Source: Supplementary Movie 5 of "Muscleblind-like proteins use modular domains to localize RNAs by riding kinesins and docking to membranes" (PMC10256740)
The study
The authors ask how MBNL proteins, which help place mRNAs within cells, engage motors and membranes, and which protein domains are involved. They fuse MBNL1 domains to MS2 coat protein (MCP) and HaloTag, so that the fusion can be tethered to a reporter RNA carrying 45 MS2 hairpins.

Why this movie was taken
It is a control comparison for that tethering system in live mouse C2C12 myoblasts. Four panels: left column, MCP-Halo alone; right column, MCP-Halo fused to the MBNL1 C-terminal tail (+MBNL C-terminus); top row, no MS2 reporter; bottom row, with the reporter (+MS2). Signal is HaloTag fusion protein labelled with JF646 ligand, apparently shown inverted (dark = signal); the RNA itself is not stained. The MCP construct carries nuclear localization sequences. The methods give 10 frames per second for 60 s for myoblast imaging; the legend gives 60 frames per second, probably playback. About half the file's frames are distinct, so exact timing is uncertain. Scale bars 5 µm.

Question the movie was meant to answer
How does the Halo signal look and behave over time in each of the four combinations of fusion protein and reporter?

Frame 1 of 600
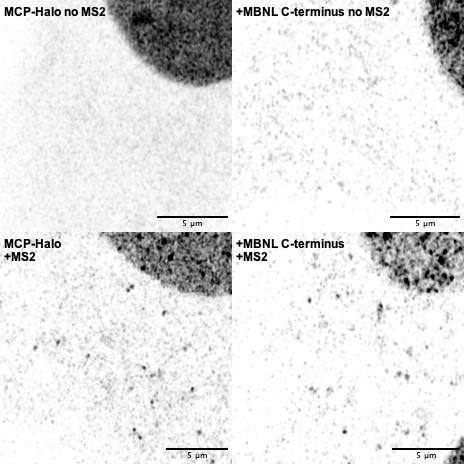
These myoblasts make a HaloTag-labelled MS2 coat protein (MCP) whose nuclear localization sequences send unbound protein through nuclear pores into the nucleus, keeping cytoplasmic background low. MCP dimers grip MS2 hairpins, so a reporter RNA with 45 of them can gather dozens of Halo molecules and stand out as one spot. Fusing the MBNL1 C-terminal tail puts many tail copies on each RNA; the comparison asks whether the tail changes RNA behaviour, for example by engaging motors or membranes, and whether it forms particles without the reporter.

At the start, import has concentrated the fusion protein in the nucleus in all four cells. Without reporter, MCP-Halo fills the cytoplasm as a smooth haze, as expected for freely diffusing protein; its denser nuclear patch may be a nucleolus. The tail fusion without reporter gives only faint, fine cytoplasmic speckle, which could be single molecules, small assemblies or noise under different contrast scaling. With reporter, both proteins form compact cytoplasmic puncta and dense nuclear foci, probably MCP-coated RNAs. In the tail cell, some puncta lie in pairs or loose groups, and one elongated cluster sits beside the nucleus. Whether any particle is diffusing, anchored or transported cannot be judged yet.

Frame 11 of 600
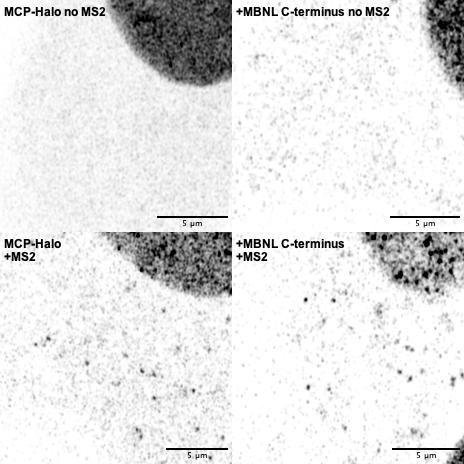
The reporter RNAs are staying close to home. In both reporter cells, many cytoplasmic puncta reappear within a few tenths of a micrometre of where they began. Their brightening and fading from one frame to the next is probably in large part exposure noise rather than travel through the focal plane, because several sites stay occupied throughout when successive frames are combined. I see no clear directed run. Over about one second, a large ribonucleoprotein moving slowly through crowded cytoplasm would look much like one loosely tethered to membrane or cytoskeleton, so the tail's effect cannot be separated yet. In the tail cell, several neighbouring pairs remain recognisable, and the elongated cluster beside the nucleus persists but becomes looser and fainter; it may be several RNAs sharing a site rather than one stable granule.

Without reporter, MCP-Halo remains a smooth haze, and the tail fusion's speckle reshuffles without a punctum I can follow. This supports reading the puncta as RNA-dependent, and suggests the tail alone forms no comparably bright, lasting particles here.

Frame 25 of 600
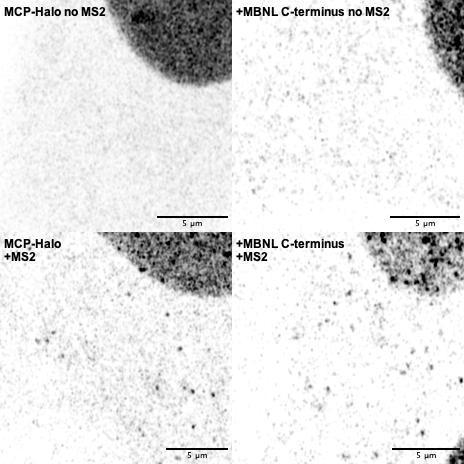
Both reporter cells still hold many of their RNAs locally, so this confinement does not require the MBNL1 tail. In the tail cell, a pair of puncta well away from the nucleus keeps its spacing and place while each member dims and returns. With MCP-Halo alone, a small group far from the nucleus also stays together, though its members shift. Other puncta in both cells fade or appear between frames, probably by moving in and out of focus, and I can follow no sustained directed run.

The elongated cluster beside the tail cell's nucleus fades, sharpens and blurs again at the same site. Its earlier loosening was therefore not steady dispersal; RNAs may be jostling within a shared pocket or on a membrane, neither of which is labelled. In the MCP-Halo reporter cell, a focus persists at the nuclear rim, possibly an RNA near the envelope, but I see no export.

Without reporter, haze and speckle are unchanged, with no lasting puncta.

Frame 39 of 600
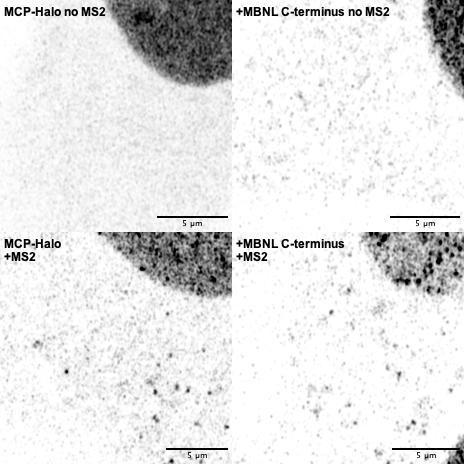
Confinement of the reporter RNAs is not rigid: some stay put while others shift within their neighbourhood. In the MCP-Halo reporter cell, the rim focus and a punctum just outside the nucleus hardly move, whereas a row of puncta deeper in the cytoplasm creeps about 0.3 µm the same way, keeping roughly its spacing. Because they move together, I would guess they are carried by a shared cytoplasmic or membrane environment rather than by separate motor runs. The small far group draws into a tighter cluster, and a bright punctum emerges nearby from a faint precursor, probably an RNA coming into focus rather than newly assembling.

In the tail cell, one punctum ends about 0.7 µm from an earlier one, though with this flicker I cannot be sure it is the same RNA. The cluster beside the nucleus remains diffuse at its site, and nuclear foci rearrange without visible export. Without reporter, neither protein forms lasting puncta.

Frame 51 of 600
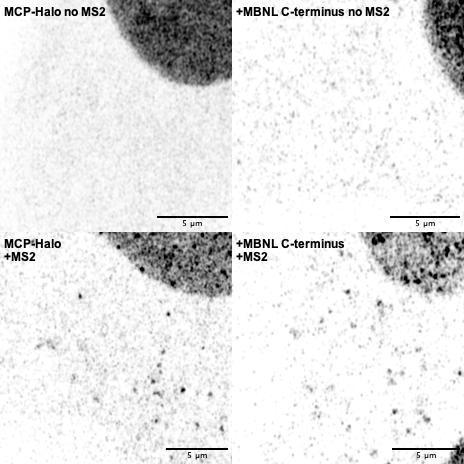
The reporter RNAs keep jostling within limited territories, and neighbours are now moving less in step. In the MCP-Halo cell, two or three puncta in the deeper cytoplasm shift about 0.4–0.6 µm in roughly the same direction, while the last member of their row stays put. This limits my shared-drift guess to a small patch of cytoplasm; independent wandering would also fit. The rim focus and the punctum just outside the nucleus hardly move. The tight far group spreads into a faint, elongated set, so its clustering was transient, more like crowding than stable RNA–RNA binding. A new punctum, about 5 µm out from the nucleus, sharpens from a faint one, probably by entering focus.

In the tail cell, the diffuse cluster beside the nucleus is compact again at the same site, which supports a recurrently occupied pocket. Other puncta flicker too much to link into runs, so I still see no tail-specific transport. Without reporter, nothing lasting forms.

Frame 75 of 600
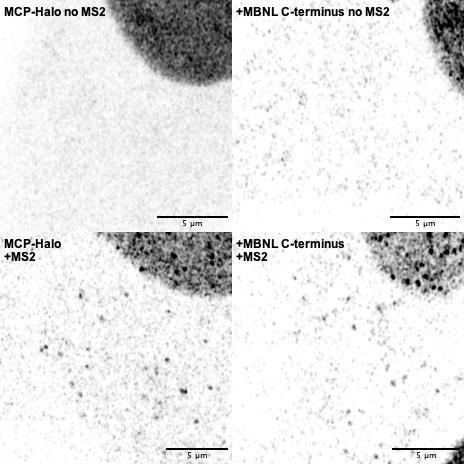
The RNAs keep returning to the same small territories, and this happens without the MBNL1 tail. In the MCP-Halo reporter cell, the far group blurs, sharpens and ends as a close pair at its old site. My "recurrently occupied pocket" beside the tail cell's nucleus is therefore not evidence of a tail effect. The brightest deep punctum stays within about 0.2 µm, and a second one appears against it late in the interval, making a close doublet. That may be a neighbouring RNA coming into focus or an RNA-RNA encounter, and fusion cannot be claimed. A punctum at the top of the deeper row settles instead of drifting on, while most of the row fades, which favours local wandering over sustained shared flow.

In the tail cell, the cluster beside the nucleus loosens and fades again, while a few other sites brighten and dim in place. Nuclear foci persist near the envelope without visible export. Without reporter, neither protein forms lasting puncta.

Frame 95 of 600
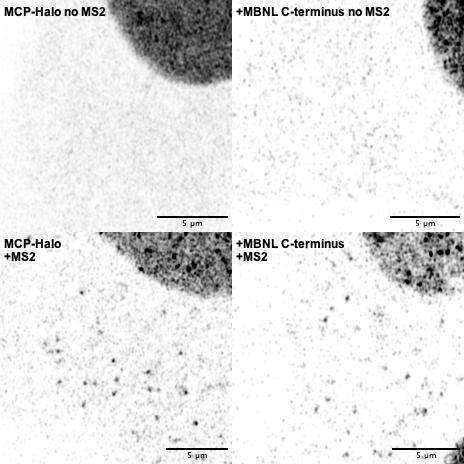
Local confinement of the reporter RNAs continues, and their close encounters look temporary. In the MCP-Halo reporter cell, the deep doublet is now a single punctum at its old site. Its partner probably slipped out of focus, though the two could simply be unresolved. The far group has spread into several faint puncta about 1 µm apart, as expected for crowding rather than durable RNA-RNA binding. The rim focus hardly moves, and another bright punctum further from the nucleus is back within about 0.2 µm of its start.

In the tail cell, two sites at mid-distance from the nucleus each hold a sharp punctum again after flickering. A loose group deeper in the cytoplasm has condensed into a compact spot, while the cluster beside the nucleus stays diffuse. RNAs probably gather and loosen at more than one place here, but MCP-Halo's groups do likewise, so no tail effect is shown. I can follow no directed run or export. Without reporter, no lasting puncta form.

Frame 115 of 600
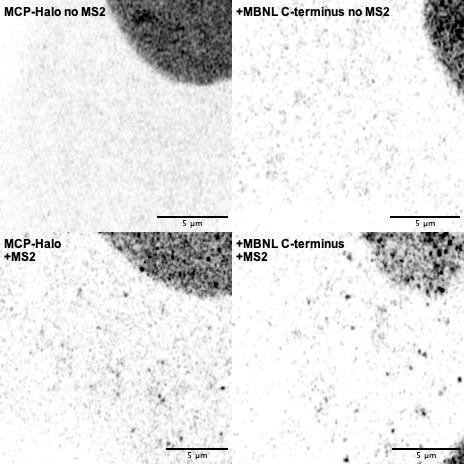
Most of the reporter RNAs I was following stay at their sites in both cells. In the tail cell, a punctum at mid-distance from the nucleus flickers but ends within about 0.2 µm of its start, although its neighbours fade. The deeper compact spot spreads into a loose group, then gathers again at the same place, and the cluster beside the nucleus briefly sharpens before turning diffuse. Such returns suggest RNAs held loosely around an anchor or pocket, possibly a membrane.

In the MCP-Halo cell, the far group becomes faint and the bright deep punctum blurs at the end of the interval, probably because that RNA moves faster or slips out of focus. Other puncta appear, including a close pair, and the number visible falls only slightly. At least three puncta, roughly 2, 5 and 10 µm from the nucleus, hold within about 0.3 µm, and the rim focus stays put, so stability does not require the tail. One cell per condition over this short interval cannot establish tethering. I can follow no directed run. Without reporter, still no lasting puncta form.

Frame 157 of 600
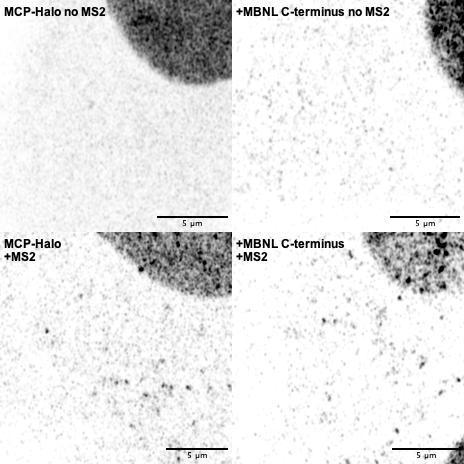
The MCP-Halo reporter RNAs keep to limited territories, and the bright deep punctum that had blurred is sharp again at its old site within about half a second. A brief blur followed by return to the same place suggests an RNA that stayed near its site rather than one that left. A punctum reappears at the old far site and seems to stay within about 0.7 µm while fading and sharpening; another, between that site and the nucleus, also flickers near its starting place. Several puncta refill the deep row, and one of them stays within about 0.2 µm over the later part of the interval. These RNAs are perhaps caged by crowded cytoplasm or weakly anchored, without needing the tail.

In the tail cell, two puncta far from the nucleus end near where they began, but the deeper compact spot has faded and the cluster beside the nucleus stays diffuse. A punctum now lies just outside the nucleus; without a visible crossing it could be export or simply an RNA entering focus. I can follow no directed run. Without reporter, no lasting puncta form.

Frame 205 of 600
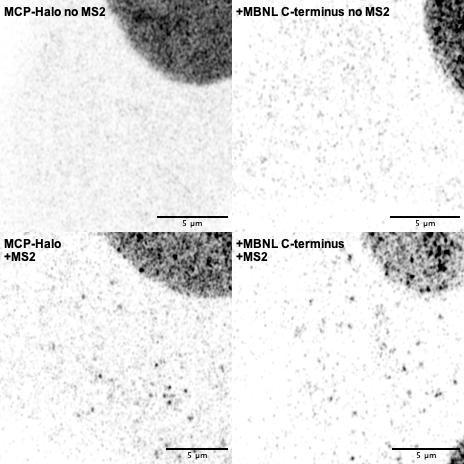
In the MCP-Halo reporter cell, the RNAs rearrange within the deep cytoplasm: the row breaks up and the puncta gather into two loose groups. One group draws into a close trio, then leaves a single clear punctum, while the other ends as about five puncta within 3 µm, still separate. The row was therefore probably not a set of RNAs fixed along one filament, and these groups look like passing neighbours sharing space between organelles, without needing the MBNL1 tail. Not all RNAs are so mobile: the rim focus stays put, and a punctum between the nucleus and the far site ends within about 0.2 µm of its start. The far site itself fades.

In the tail cell, a few deep sites are also occupied within about 0.3 µm of their earlier positions, and the diffuse cluster beside the nucleus persists. A faint punctum is still present just outside the nucleus, about 0.4 µm from its earlier place; it lingers there rather than moving away, so it adds no support for export. I can follow no directed run. Without reporter, no lasting puncta form.

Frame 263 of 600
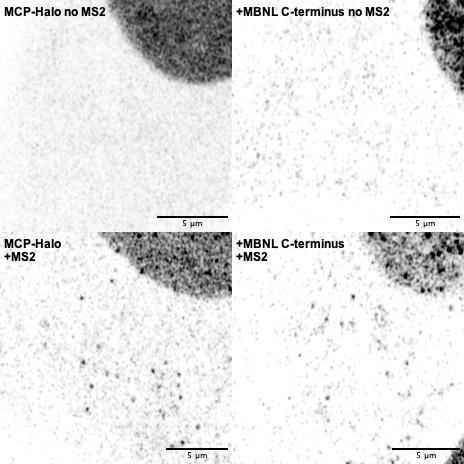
In the tail cell, two reporter-RNA sites are held more steadily than the rest. A punctum at mid-distance from the nucleus stays within about 0.2 µm, visible throughout while it dims and sharpens, and a deeper one also keeps its place as a loose group gathers and thins around it. A single RNA drifting in and out of focus would rarely return so faithfully, so these RNAs are probably anchored or caged, perhaps on a membrane or filament. Other tail-cell RNAs are less settled: one near the nucleus fades, and the cluster beside the nucleus stays diffuse.

In the MCP-Halo reporter cell, the deep group of about five loosens into a scattered set over a similar area, and a new loose row forms nearby. Its punctum between the nucleus and the far site again ends within about 0.2 µm of its start, so stability remains possible without the tail. I can follow no directed run or export. Without reporter, haze and speckle are unchanged.

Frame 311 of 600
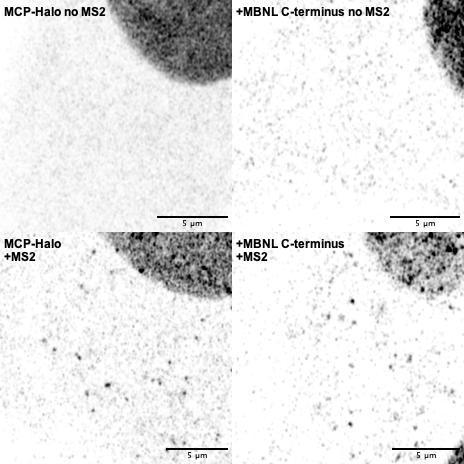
The tail cell keeps RNAs at a few sites while others around them come and go. A punctum about 3 µm from the nucleus stays within about 0.4 µm as it dims and sharpens, and one about 5 µm away is even more local. A third, at a similar distance, alternates between one spot and a close pair about 0.4 µm apart, suggesting two RNAs sharing an anchor or pocket, though fast movement of one could mimic this. The deeper site I called steadily held still holds its punctum within about 0.2 µm; it drops out of single frames but not when successive frames are combined, so noise explains the gaps better than release.

The MCP-Halo reporter cell rearranges more: its deep scattered set is redistributed, its recurrent punctum between nucleus and far site dims and shifts about 0.7 µm, and one punctum resolves into two that separate to about 1.5 µm within about 1.5 s, probably neighbouring RNAs parting. A nearby punctum becomes bright and elongated, perhaps two RNAs together. A bright deep punctum and the rim focus still persist. This contrast would fit tail-dependent tethering, but one cell of each kind cannot show it. I can follow no directed run or export. Without reporter, no lasting puncta form.

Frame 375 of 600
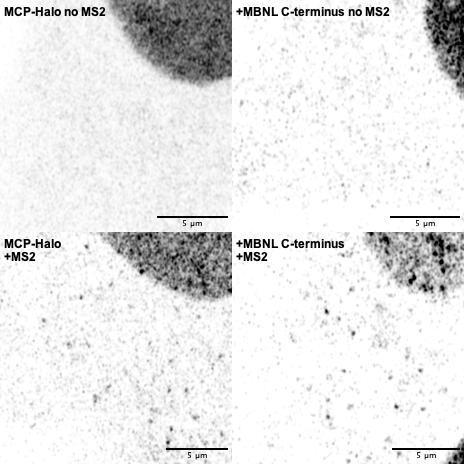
The tail cell's RNAs now look less fixed than I described: some sites creep, although none of those I can follow best simply empties. A punctum about 5 µm from the nucleus moves gradually about 0.7 µm farther from it, while one between it and the nucleus moves about 0.8 µm the opposite way. A third close to the nucleus and the deep, steadily held punctum hardly move. Such disagreement among neighbours argues against one cytoplasmic patch sliding as a whole; it looks more like separate RNAs shifting on loose tethers or within soft cages. I see no fast, motor-like run. The diffuse cluster beside the nucleus keeps its two faint patches, and one punctum close to the nuclear edge is lost before the end.

In the MCP-Halo reporter cell, the neighbourhood of the elongated punctum stays occupied within about 0.6 µm for most of the interval and ends as two puncta about 1 µm apart, so it probably did hold two RNAs. The bright deep punctum and the rim focus persist. Local retention with slow rearrangement therefore occurs with or without the tail. Without reporter, no lasting puncta form.

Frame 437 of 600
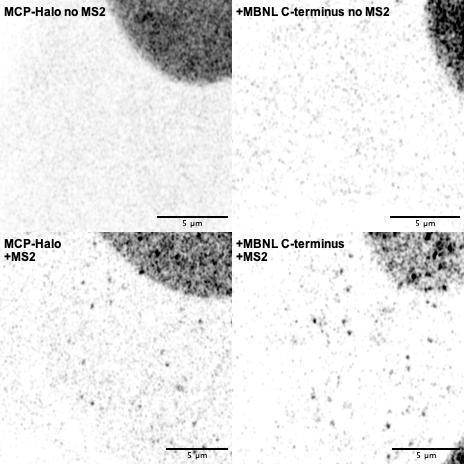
The tail cell's RNAs now show both behaviours side by side. The punctum about 5 µm from the nucleus that had crept outward now stays within about 0.3 µm and is visible throughout, so its creep was not steady drift. A neighbour, at first about as steady, reappears about 1 µm farther from the nucleus and seems to hold there. That looks like a hold that loosened, though a different RNA entering focus would look similar. A deeper punctum keeps its site as well, and the two faint patches beside the nucleus persist.

With MCP-Halo and reporter, the elongated punctum's neighbourhood is repeatedly reoccupied within roughly 1 µm, the rim focus stays, and another punctum near the nucleus later holds within about 0.2 µm. The bright deep punctum keeps its site while the group around it sharpens, then thins. Local retention thus still does not require the tail, and I see no directed run. Without reporter, no lasting puncta form.

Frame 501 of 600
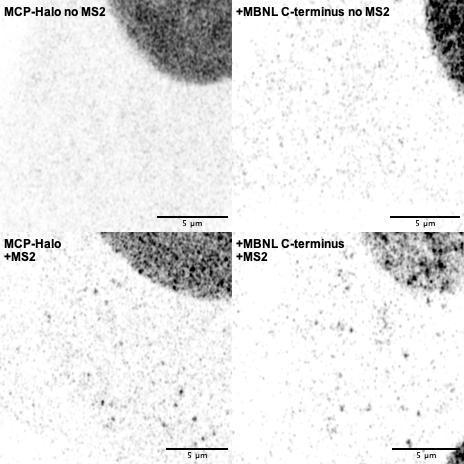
The reporter RNAs keep gathering and loosening around recurrent sites in both cells. In the MCP-Halo cell, the long-held deep site shows about three puncta, then a pair roughly 1 µm apart that keeps reappearing; one member stays within about 0.2 µm over the later part. Neighbouring RNAs probably share a cage or anchor there while remaining separate. Further over, a punctum holds within about 0.6 µm, blurs and is lost, before a bright one appears 0.9 µm from the start, perhaps a different RNA. The rim focus is unmoved.

In the tail cell, punctum sites about 5 µm from the nucleus recur within about 0.3 µm. The two faint patches beside the nucleus briefly strengthen and end as one loose, elongated group, so they are probably parts of one RNA-rich neighbourhood. One RNA about 10 µm from the nucleus behaves differently: it probably shifts about 1.5 µm over the last five seconds, with pauses and reversals. That looks like an untethered RNA wandering rather than a motor run, and shows that the tail does not hold every RNA. Without reporter, no lasting puncta form.

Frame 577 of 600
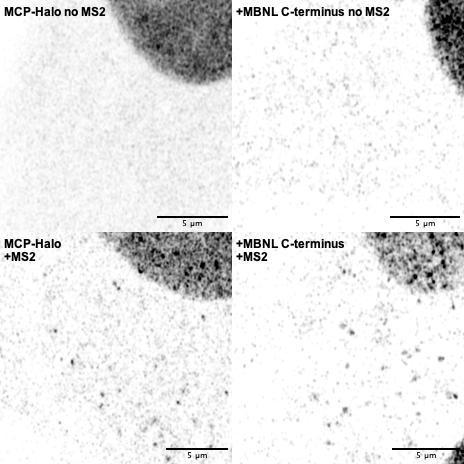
Most reporter RNAs I can follow are held locally in both cells, but one tail-cell RNA is clearly mobile. In the tail cell, a deep RNA moves about 2 µm over some 4.5 s, then turns back and ends within about 1 µm of a punctum that has kept its own place. The two come close without any fusion that I can confirm. Its halting, reversing path looks more like free wandering than a motor run, although single frames alone would not link it. The pair about 5 µm from the nucleus ends within about 0.3 µm of its start. The group beside the nucleus fades again, and more puncta show deeper in this cell.

In the MCP-Halo reporter cell, two puncta about 2 µm from the nucleus, in a neighbourhood occupied for much of the movie, merge or resolve as they flicker and stay within a few tenths of a micrometre over most of the interval. They probably share a cage or anchor. Both members of the deep pair remain at their site, and the rim focus is unmoved. Two bright puncta far from the nucleus appear late, probably by entering focus.

Near the movie's end, lasting puncta have needed the reporter, whereas any tail effect on RNA mobility remains unresolved by eye.

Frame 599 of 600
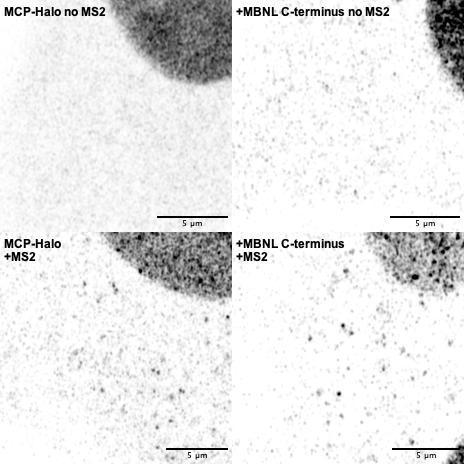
In its last moments the MCP-Halo reporter cell again shows reporter RNAs held locally without the MBNL1 tail. The pair about 2 µm from the nucleus persists within a few tenths of a micrometre, and the rim focus is unmoved. Farther out, a bright punctum resolves into two, which separate to about 1 µm, draw closer again and end as faint signal; these are probably neighbouring RNAs jostling in a shared space. A close pair becomes visible deeper in the cytoplasm.

In the tail cell, the pair about 5 µm from the nucleus ends within about 0.3 µm of its start, and a large nuclear focus near the envelope keeps its place. The mobile deep RNA dims, moves away from its neighbour and sharpens again about 1.1 µm from its start, while the neighbour holds its place. Several deeper puncta fade.

Without reporter, haze and speckle persist without lasting puncta. Across the movie, durable particles depend on the reporter RNA, which argues against spontaneous aggregation of either protein. Whether the tail tethers or transports RNA would need tracking across many cells.

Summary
MCP-Halo, carried into the nucleus by its localization sequences, binds MS2 hairpins, so one 45-hairpin RNA can gather enough dye to appear as a spot. In all four cells the nucleus stays enriched from frame 1 to 599 (all 600 frames differ, so about a minute at 10 frames per second). Without reporter, MCP-Halo stays a smooth cytoplasmic haze and the tail fusion a fine, reshuffling speckle. With reporter, both proteins mark cytoplasmic puncta and nuclear foci, probably coated RNAs.

These puncta flicker, in large part from exposure noise; with successive frames combined, several sites stay occupied for most or all of the minute. In the MCP-Halo cell, two deep puncta can be followed from frame 1 to 599 while their neighbours regroup. In the tail cell, sites about 1.5, 5 and 10 µm from the nucleus are similarly long-lived, though some creep about 0.7 µm (frame 375). One tail-cell RNA instead wanders about 3.5 µm in 9–10 s (frames 452–547), halting and reversing. I could follow no motor-like run or nuclear export.

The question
The movie answers this clearly for particle formation: bright lasting puncta appear only with reporter, with either protein. The reporter cells show about five bright cytoplasmic puncta per 100 µm² per frame; the tail fusion without reporter shows about 0.1 and MCP-Halo none, and nothing there lasts a second. This argues against the tail alone forming comparable particles, although contrast may differ between panels.

For motion it gives a hint. Tail-cell puncta spread less, with a mean squared displacement over one second of about 0.09 µm², against 0.15 µm² for MCP-Halo. That would fit the membrane anchoring attributed to the MBNL C-terminal domain [PMC13227107]. But there is one cell per condition, and in the authors' companion movie the same measure is low in one cell whose fusion lacks the tail, so cell-to-cell differences could explain it.

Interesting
A focus at the nuclear rim of the MCP-Halo reporter cell keeps its place from frame 1 to 599, as do several other foci in that nucleus; the rim focus shifts only about 0.2 µm, as the nuclear edge does. This favours attachment to chromatin or the envelope. Its persistence is clear, its identity a guess; it could be a transcription site or an RNA at a pore. Labelling pores and the reporter locus, with and without transcription inhibition, would separate these.

The tail cell's nucleus holds more and brighter foci than the MCP-Halo reporter cell's, and neither nucleus without reporter has comparable ones. The tail might promote RNA clustering, since MBNL1 can self-associate through exon 7 [PMC13227107], or reporter expression may simply be higher. Confidence is low; counting RNAs per focus by single-molecule FISH in expression-matched cells would test it.

The tail cell's diffuse cluster beside the nucleus stays at one site as two faint patches throughout, changing compactness. RNAs may share a membrane or organelle-bounded pocket. I am fairly sure it persists, but not of the cause. Co-labelling ER, Golgi and microtubules, then perturbing each, would test this, alongside MCP-Halo controls.

